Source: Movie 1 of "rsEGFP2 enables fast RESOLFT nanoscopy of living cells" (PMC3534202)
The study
The authors made rsEGFP2, a green fluorescent protein that light can switch on and off repeatedly, and tested it as a tag for RESOLFT, a super-resolution method in which a doughnut-shaped beam switches off the fluorophores around a small central spot that is then read out.

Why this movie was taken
It is a time-lapse test of the tag in a living cell. A PtK2 (Potorous tridactylis) cell expresses vimentin, an intermediate filament protein, with rsEGFP2 fused to its C-terminus; imaging was at 35°C. One panel, one channel: the black-red-yellow-white colours show rsEGFP2 intensity. The grey side strips are not image. 20 RESOLFT images, one every 100 s; field 10 µm × 10 µm, recorded with 20 nm pixels. Each image is scanned pixel by pixel (380 µs per pixel), so one frame takes most of the interval. The images are probably Richardson-Lucy restored, as in the matching figure; the caption does not say. No clock or scale bar is printed.

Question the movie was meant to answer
What can be seen of the vimentin filaments over repeated RESOLFT imaging, do they change, and how does the signal hold up?

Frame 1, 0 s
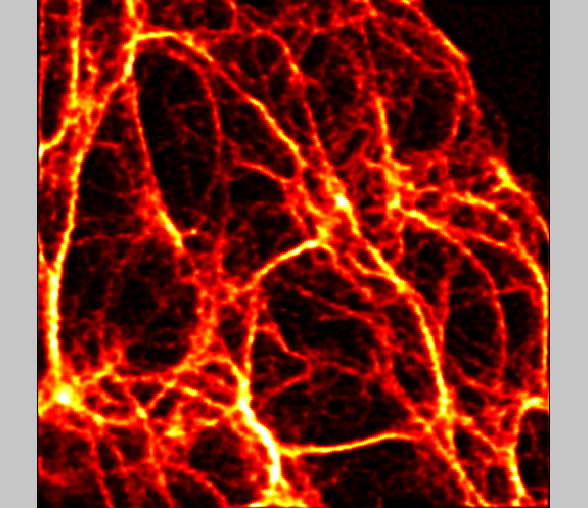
Vimentin forms the intermediate-filament network of this PtK2 cell, a flexible scaffold that spreads load and helps position organelles. Its rod-shaped subunits assemble into apolar filaments about 10 nm thick, with rsEGFP2 here carried on their C-terminal tails, so signal reports the local amount of tagged vimentin. Work in other cells shows that these filaments are long-lived but not inert: they exchange subunits along their length, break and rejoin end to end, and are moved by microtubule motors and actin flow. The time-lapse asks whether such remodelling can be followed at 100 s intervals while the tag is switched repeatedly, and whether its signal lasts.

At the start the network is well assembled and continuous. Thick, strongly labelled bundles curve across the cytoplasm and meet at dense junctions, while much fainter threads branch between them and cross the meshes, some of which are several micrometres long. The faintest threads may be single filaments or small groups; RESOLFT cannot resolve 10 nm, so width alone does not decide. The gently bowed bundles fit a flexible network under uneven load, though tension is not measured. The dark meshes probably hold organelles or other unlabelled cytoplasm, and the empty corner may be vimentin-free cytoplasm or lie outside the cell.

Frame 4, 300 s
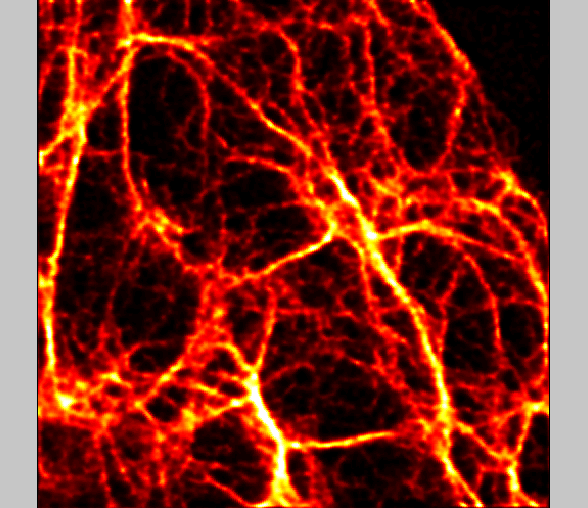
The vimentin network is rearranging within minutes while keeping its overall architecture, so its long bundles act as a persistent but mobile frame. The clearest change is beside the long central bundle. A separate junction feeding arcs toward the cell margin drew in over about 200 s, and its main arc now appears to branch from the central bundle, which is brighter there. Transport along microtubules or actin-driven flow could have brought them together, with lateral association following. Overlap at different heights would look similar, so fusion is not shown.

The cross-bundle between the two lower junctions stayed nearly straight, kinked sharply at 200 s and was straight again by 300 s. This suggests brief slack or compression, although movement during the slow scan could exaggerate the kink. Fine threads in the mesh above it changed most, their pattern differing in every image, through bending, sliding or leaving focus. The tag shows no obvious fading after four images, unless brightness was rescaled.

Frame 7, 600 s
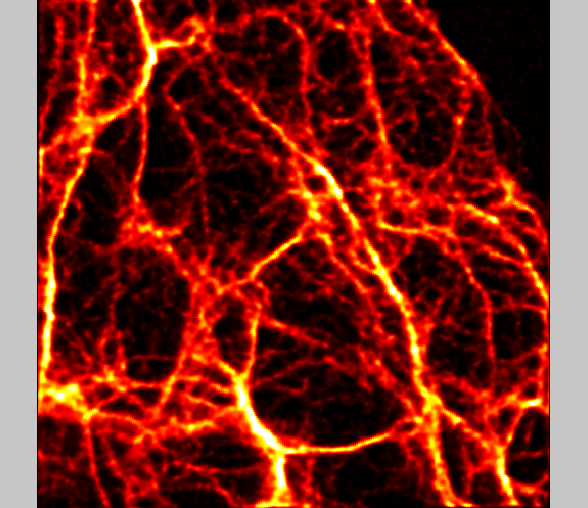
The vimentin network is now losing connections as well as making them. At 400 s a thick bundle still ran unbroken from the upper junction into the long central bundle. By 500 s it ended in a stub, leaving only faint threads across the gap, and by 600 s the stub had shortened and kinked. The upper junction meanwhile shifted about 0.4 µm toward the gap, and its link to the neighbouring side bundle brightened and bowed. The bundle probably severed or unbundled, although part of it could have left the focal plane. A strand cut under strong tension should let its anchor spring away from the gap, so the junction's opposite movement gives no sign that a large pull was released.

The arc toward the cell margin also came away from the central bundle by 400 s, curled into a hook, then straightened. Its earlier contact was therefore brief, favouring loose association or overlap over stable fusion. The central bundle's lower part moved about 0.3 µm toward the neighbouring junction, and the cross-bundle between them now sags, as a slackened flexible strand would. Fine threads stay clear, but the signal has slipped to about 91% of its starting level, a first hint of bleaching.

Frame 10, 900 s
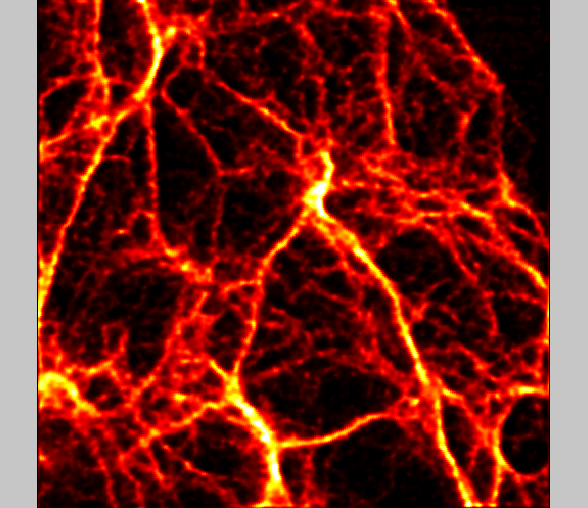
The vimentin network is reconnecting around the central bundle's upper part, where two neighbouring strands gather into one node. At 600 s the bundle passed beside a separate junction. By 800 s its upper stretch had bent into a bright hook, and by 900 s it meets that junction in a compact, intense knot topped by a short stub. Only thinner strands now lead on toward the upper junction. Between 800 and 900 s the node's peak rises by about a quarter relative to the field, but its total signal only by about 6%. The knot is therefore mostly gathered filament rather than newly made vimentin, as folding and lateral bundling of a slack strand would give; overlap in depth remains possible.

Load paths changed elsewhere. The knot's side branch now runs directly to the inner lower junction, and the long bundle on the far side of the network, wavy at 800 s, is taut-looking by 900 s. The cross-bundle flexed from sagging to arched to S-shaped, so it still behaves as slack. The network's outer border, still until about 600 s, has begun to advance, by about 0.3 µm. Fine threads remain visible, although the signal is down to about 84%.

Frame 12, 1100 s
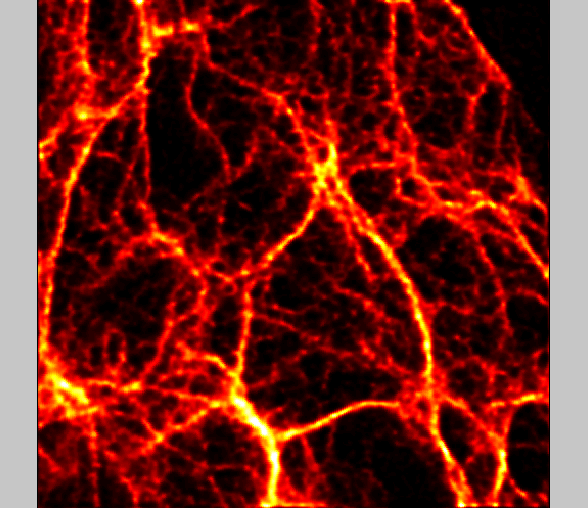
The vimentin knot is loosening, which supports the view that it was gathered filament rather than new assembly. By 1000 s the compact knot has become a star of converging strands, and by 1100 s it is an open lattice with visible gaps, while the bundle below splays into several strands. Its peak drops by about a fifth relative to the field between 900 and 1100 s while its total signal barely changes, as spreading of the same filaments would give.

The node also shifts about 0.5 µm toward the upper junction, more than the roughly 0.15 µm by which the field as a whole moves that way, and by 1100 s an arched strand links the two. That thinner route probably restores some of the connection lost by 600 s, although pulling is not measured. The central bundle meanwhile bows about 0.4 µm toward the margin, and the outer border beyond it creeps on by about 0.2 µm. On that side, a strand that stopped short at 900 s now continues into the lateral band, whose loose threads merge into fewer, thicker strands, as lateral association or a focus shift would produce.

The cross-bundle straightens, then arches again. Fine threads persist, but the signal is now about 79% of its starting level.

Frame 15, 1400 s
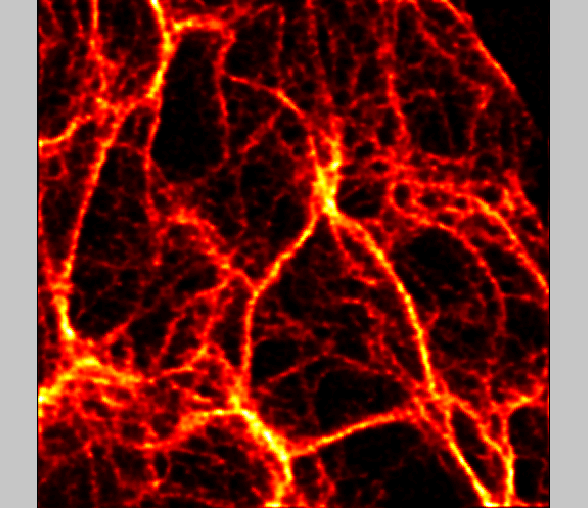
The vimentin strands at the central node repeatedly zip and unzip, so the open lattice was a temporary state. By 1200 s the node is compact again, at 1300 s it parts into strands lying side by side, and by 1400 s these have closed into a longer, denser node. Its fork now lies about 0.5 µm farther from the upper junction than at 1200 s, as zipping along the two arms would produce. The splayed strands below re-form one main bundle with a thin companion, probably by lateral association, although a focus change could contribute.

Slack is being taken up elsewhere. The cross-bundle stays arched through 1300 s, then is nearly straight by 1400 s, although its ends do not clearly separate. The long bundle on the far side of the network moves about 0.3 µm toward the centre of the network by 1400 s, whereas the central bundle barely follows, arguing against whole-cell drift alone.

Connections still turn over: the strand bordering the dark upper mesh fed a thick bundle until 1300 s, but by 1400 s the bundle ends in a frayed hook beside it. Thin filaments now outline that mesh's rounded end, perhaps around an organelle. The outer border continues its slow advance. Fine threads remain clear at about 76% of the starting signal.

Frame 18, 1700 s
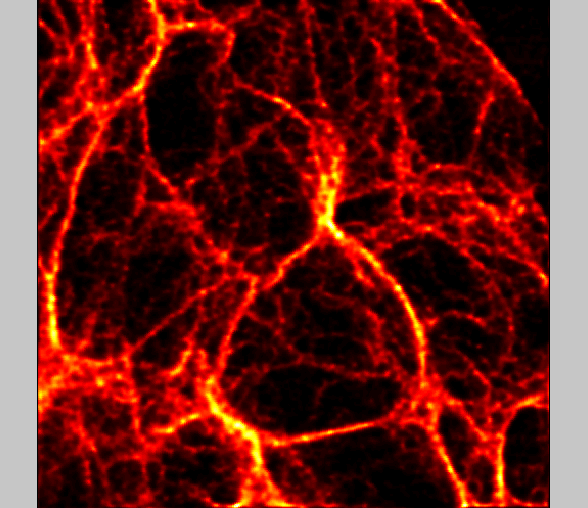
The vimentin network is being stretched inward, away from the margin, and some strands straighten as their anchor points separate. The inner junction, at the end of the cross-bundle farther from the margin, shifts about 0.55 µm inward, mostly between 1600 and 1700 s, while the central bundle on the other side moves less than 0.1 µm. The gap between them widens by nearly 0.5 µm and the cross-bundle is now almost straight, as a slack strand drawn tight would be, although force is not measured. A curved thread in the inner mesh also becomes almost straight. The field as a whole moves less than 0.1 µm in that time, so this points to local pulling, possibly by motors or actin flow, rather than stage drift.

The central node opens at 1600 s, with its two arms separating, then closes by 1700 s with the fork about 0.5 µm farther from the upper junction than at 1400 s. That resembles reversible unzipping and rezipping, though a focus change could mimic it.

The frayed hook rejoins the strand bordering the upper mesh, so that break was temporary. Fine threads persist after eighteen images, but the signal has fallen to about 68% of its starting level.

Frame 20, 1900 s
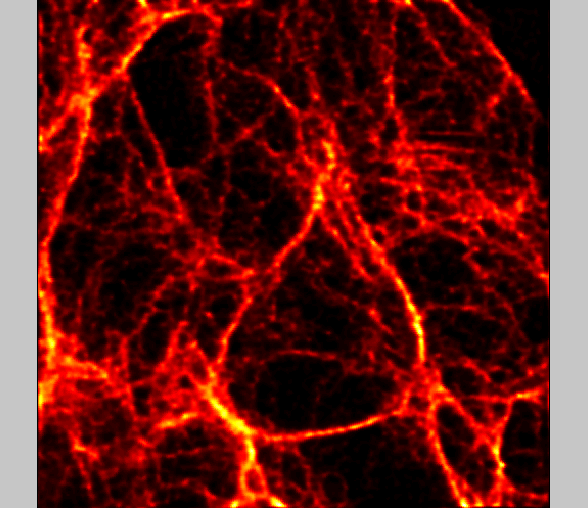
The vimentin network is coming apart into its component strands at the central node again, which supports reversible unzipping. By 1800 s parallel strands separate at the fork, and by 1900 s the upper part of the central bundle is two or three strands diverging from the node. The node's peak falls by about a fifth relative to the field while its total signal holds steady, so its filaments are spreading rather than being lost. The thick bundle below the inner junction also opens a small loop.

Strain is shifting elsewhere. The upper junction moves about 0.4 µm away from the node, while the strand bordering the dark mesh loses its kink and pulls nearly straight. The cross-bundle regains a slight sag although its ends are no closer, so it has probably been fed from a junction or has lengthened. The link from node to lateral band is no longer distinct; the parallel streaks there follow the scan lines and probably reflect movement during scanning rather than new filaments.

After twenty images the main bundles persist while their connections have repeatedly changed. Fine threads remain resolved, but the signal is about 64% of its starting level, a loss of roughly 2% per image. Such even dimming across bundles and fine threads suggests gradual bleaching of the tag.

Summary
Vimentin forms a flexible intermediate-filament scaffold in this PtK2 cell. Its main bundles act as a lasting frame, while junctions and finer threads change between images. A thick upper bundle ran unbroken into the central bundle until 400 s. By 500 s it ended in a stub, probably after severing or unbundling. Neighbouring strands then gathered into an intense knot (900 s), which loosened into an open lattice by 1100 s. The node was compact at 1200 s, parted at 1300 s, closed by 1400 s, opened at 1600 s, closed by 1700 s and splayed into separate strands by 1900 s. Its total signal stayed nearly constant relative to the field while its peak rose and fell, so filament was gathered and spread rather than made and lost. The cross-bundle between the lower junctions alternately sagged, arched and straightened, as a flexible strand does when its anchors move. Junctions shifted by different amounts, up to about 0.6 µm, so stage drift alone cannot explain the motion. Microtubule motors, known to move vimentin in other cells (PMC12989643), and actin flow are possible drivers, but neither was imaged. Subunit exchange also cannot be seen, because all tagged vimentin carries the same label.

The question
The movie answers this. Filaments and bundles are clearly resolved in all 20 images, down to faint threads that may be single filaments or small groups. They clearly change: compare 400 with 500 s for lost continuity, and 900, 1100, 1400 and 1900 s for knotting and splaying. Apparent fusion or breakage could still be overlap or focus change, and movement during the slow scan can distort strands. The signal lasts but fades: mean displayed intensity is level for three images, then falls steadily to about 64% at 1900 s, roughly 2% per image. Bundles and fine threads dim alike in every part of the field while sharpness holds, so gradual bleaching of rsEGFP2 is likelier than focus loss or filament spreading. Photoswitching fatigue is known for this protein (PMC12672575). The brightest level also falls, so images were not each rescaled to their own maximum, but an unknown display curve makes these figures approximate. Without an unimaged control, light-induced remodelling is not excluded.

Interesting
1. The network's outer border beside the empty corner advances about 0.7 µm between 600 and 1900 s, mostly before 1300 s, while the inner junction ends about 0.5 µm inward. Whole-field movement explains only about 0.2 µm of the advance, so the network is being spread. The cell edge may be moving, or vimentin may be entering existing cytoplasm. The advance is fairly certain, the cause is not. A membrane marker, with actin or microtubule drugs, would separate these.

2. The central node repeatedly opens and closes, suggesting reversible lateral bundling. I am moderately confident, since focus changes could contribute. Faster three-dimensional imaging, with plectin labelled or depleted, would test whether crosslinkers control it.

3. The mesh above the cross-bundle is crossed by threads at 0 s, yet by 1900 s its lower part is a rounded clearing bordered by arched filaments, with about half its initial share of the signal. A moving organelle may push filaments aside, or they may leave focus. The clearing is visible, but an organelle is a guess. Two-colour imaging with mitochondrial, lysosomal or lipid-droplet markers would test it.

